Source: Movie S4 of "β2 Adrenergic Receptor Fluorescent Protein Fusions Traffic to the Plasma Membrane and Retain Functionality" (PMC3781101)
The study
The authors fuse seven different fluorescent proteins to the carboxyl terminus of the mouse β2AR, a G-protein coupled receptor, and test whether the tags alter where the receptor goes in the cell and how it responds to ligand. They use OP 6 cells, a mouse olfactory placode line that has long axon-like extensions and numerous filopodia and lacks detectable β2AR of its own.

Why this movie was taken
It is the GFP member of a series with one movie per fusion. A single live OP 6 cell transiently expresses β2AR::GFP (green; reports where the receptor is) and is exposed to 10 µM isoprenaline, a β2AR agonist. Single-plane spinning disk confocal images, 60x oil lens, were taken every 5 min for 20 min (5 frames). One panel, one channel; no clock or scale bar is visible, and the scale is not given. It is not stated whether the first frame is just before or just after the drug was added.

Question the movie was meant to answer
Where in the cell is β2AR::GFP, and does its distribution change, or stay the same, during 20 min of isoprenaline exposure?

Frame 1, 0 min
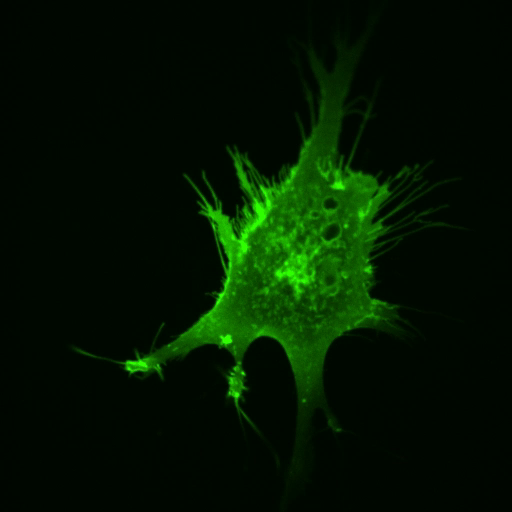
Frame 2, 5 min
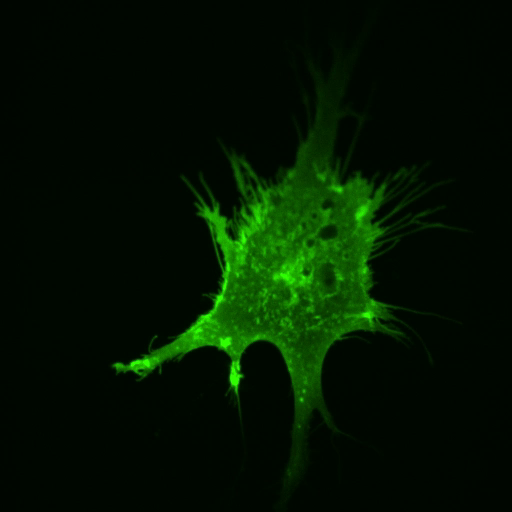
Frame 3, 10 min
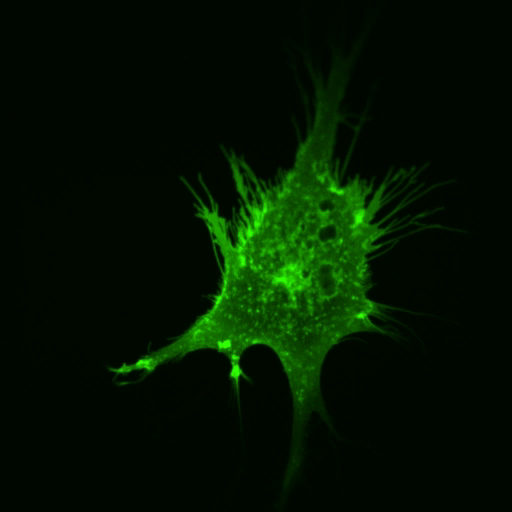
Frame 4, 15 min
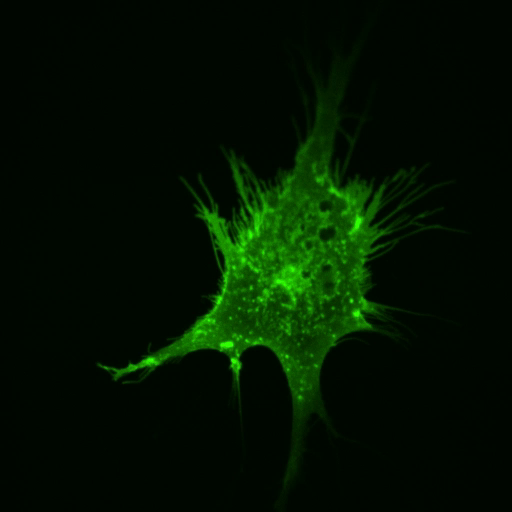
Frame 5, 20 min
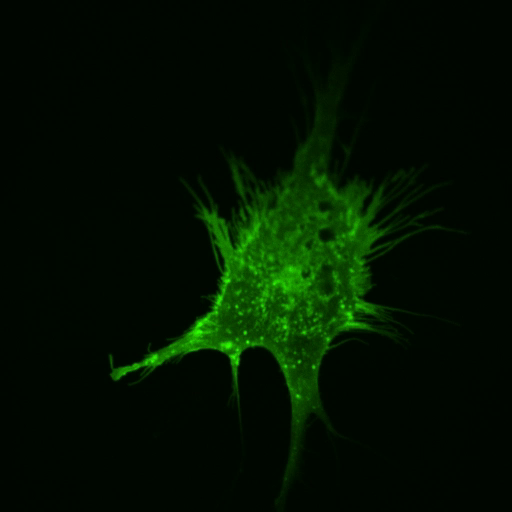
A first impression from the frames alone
Receptor puncta gain is regional: the brightest puncta appear peripherally, while small dense ones lie under the central cluster. Seen: at 0 min the lower body near its concave edges is nearly smooth. At 15 and 20 min bright, round, separate β2AR::GFP puncta lie close to those edges, at the root of the lower process and along the right side, while the zone under the central cluster holds a dense field of smaller, fainter, often elongated puncta. The upper left body gains far fewer. Known: agonist-bound β2AR enters early endosomes, which often enlarge as they move inward, so brighter peripheral puncta with smaller central ones is not the simplest expected gradient. Inference: uptake may be favoured at smooth, filopodia-poor membrane, or the small central puncta may be recycling or Golgi-derived carriers of a different class. A focal tilt toward the lower cell could produce part of the asymmetry.

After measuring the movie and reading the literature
Receptor spots look regional; cause not shown
In the one GFP cell filmed with the drug, receptor-filled spots gather most clearly in the lower and right parts, but shifting focus and uneven background cloud the comparison with the upper part, and the spots do not follow where filopodia are few.

The tests this claim needs, z-stacks, surface labelling, compartment markers and tracking in seconds, cannot be run on five single planes. The one available test of smooth-membrane uptake came out against it: in one cell, spot gain across 15 edge sectors does not fall with filopodia density (rho 0.20 and 0.13, not significant), and the three sectors almost free of filopodia changed by +1, 0 and -1 spots at 15 min.

What is seen is this. Isoprenaline makes β2AR::GFP gather into spots. High-contrast spots rise from 3 to 17 in the lower left, 1 to 7 at the root of the lower process and 3 to 14 on the right. Total counts rise in 3 of 5 agonist cells and not in the single no-drug control.

Whether the upper cell gains fewer depends on the measure. On absolute contrast the upper left hardly gains at 15 min (27 to 33, or 18 to 18), as the first reader said. On relative contrast it rises (4 to 9, or 12 to 25), but recovery of injected spots there improved from 20% to 55%, so that rise may be better visibility. At 20 min upper counts fall while the upper cell dims and the lower process sharpens, which suggests a moving or tilting plane (inference). Against focus as a full account, the upper-right filopodia were sharper at 15 min than at 0 min.

Two classes of spot are not shown. Edge spots in the lower body are brighter (rho with edge distance -0.26 and -0.31; integrated signal p=0.004 at 20 min), but the gap was largest at 0 min, when edge ridges and clumps dominate, and elongation does not differ. Across the whole cell edge distance has no effect, and spots are slightly brighter near the cluster at 15 min (p=0.044). No other agonist movie shows brighter edge spots at 20 min; Teal and mCherry show the reverse.

Ordinary uptake into endosomes without a shown regional preference is the best explanation, at about 55%; a genuine bias in this one cell is about 30%. Cause and compartment are untested here. The nearest paper is the source itself, which reports larger and more numerous puncta and colocalisation with transferrin and β-arrestin2; PMC3924264 shows large β2AR endosomes within 4 min. What is left as new is an unconfirmed bias in one cell, so it scores low.

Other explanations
Probabilities are exclusive of the main explanation.
1) Genuine regional bias in this one cell (thickness, adhesion or polarity). For: absolute counts at 15 min rise low and right but hardly in the upper left; lower-body edge puncta are brighter (rho -0.26, -0.31); mCerulean3 gains discrete puncta in its processes (by eye). Against: one plane, unequal visibility, upper loss at 20 min coincides with dimming. About 0.30.
2) Uptake favoured at smooth, filopodia-poor membrane. For: process root and lower margin gain spots. Against: rho +0.20 and +0.13 (n.s., 15 sectors of one cell); three filopodia-free sectors gained +1, 0, -1 at 15 min. Birth sites cannot be seen at 5 min intervals. About 0.05.
3) Two vesicle classes. For: edge puncta wider, brighter at 20 min (p=0.018, 0.03; integrated p=0.004). Against: overlapping, largest amplitude gap before uptake, no elongation difference; fits include edge ridges; no markers. About 0.07.
4) Pure artefact without uptake. Against: spots rise in several regions on absolute thresholds and not in the control. About 0.03.

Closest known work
PMC3781101 (opened): nearest; same cells and movies, agonist-induced rise in puncta size and number; no regional analysis in the passages read.
PMC3924264 (opened, passages): in HEK293 cells β2AR reaches endosomes of 1200-1400 nm within 4 min, LHR smaller 400-500 nm ones; large early β2AR endosomes therefore expected. No map against edge or filopodia in the passages read.
PMC4930482 (opened, passages): perinuclear cloud and mobile peripheral endosomes; other cells, no β2AR in the passages read.
PMC2569931 (opened, passages): about 43% of vesicles show β2AR-transferrin colocalisation; no regional pattern in the passages read.
PMC5732320, PMC9719557 (abstracts only): β2AR as early-endosome localised; Piezo1 depleted from filopodia.
Left as new: only an unconfirmed lower/right bias in one cell. These searches found no paper relating β2AR uptake to local filopodia density.

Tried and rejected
A single threshold for regional counts (the upper result depends on it; four reported). My first reading that the upper left clearly gains spots: narrowed, because absolute counts are flat and injected-spot recovery improved from 0.20 to 0.55. Whole-cell edge correlation (null in the main movie at 15 and 20 min). Filopodia correlation (null). Gaussian fits for two classes (overlapping, include edge ridges). First injection script gave no output, rewritten as a check. Not possible: z-stacks, surface-only label, Rab5/Rab11/Golgi markers, second-scale tracking, calibrated sizes.

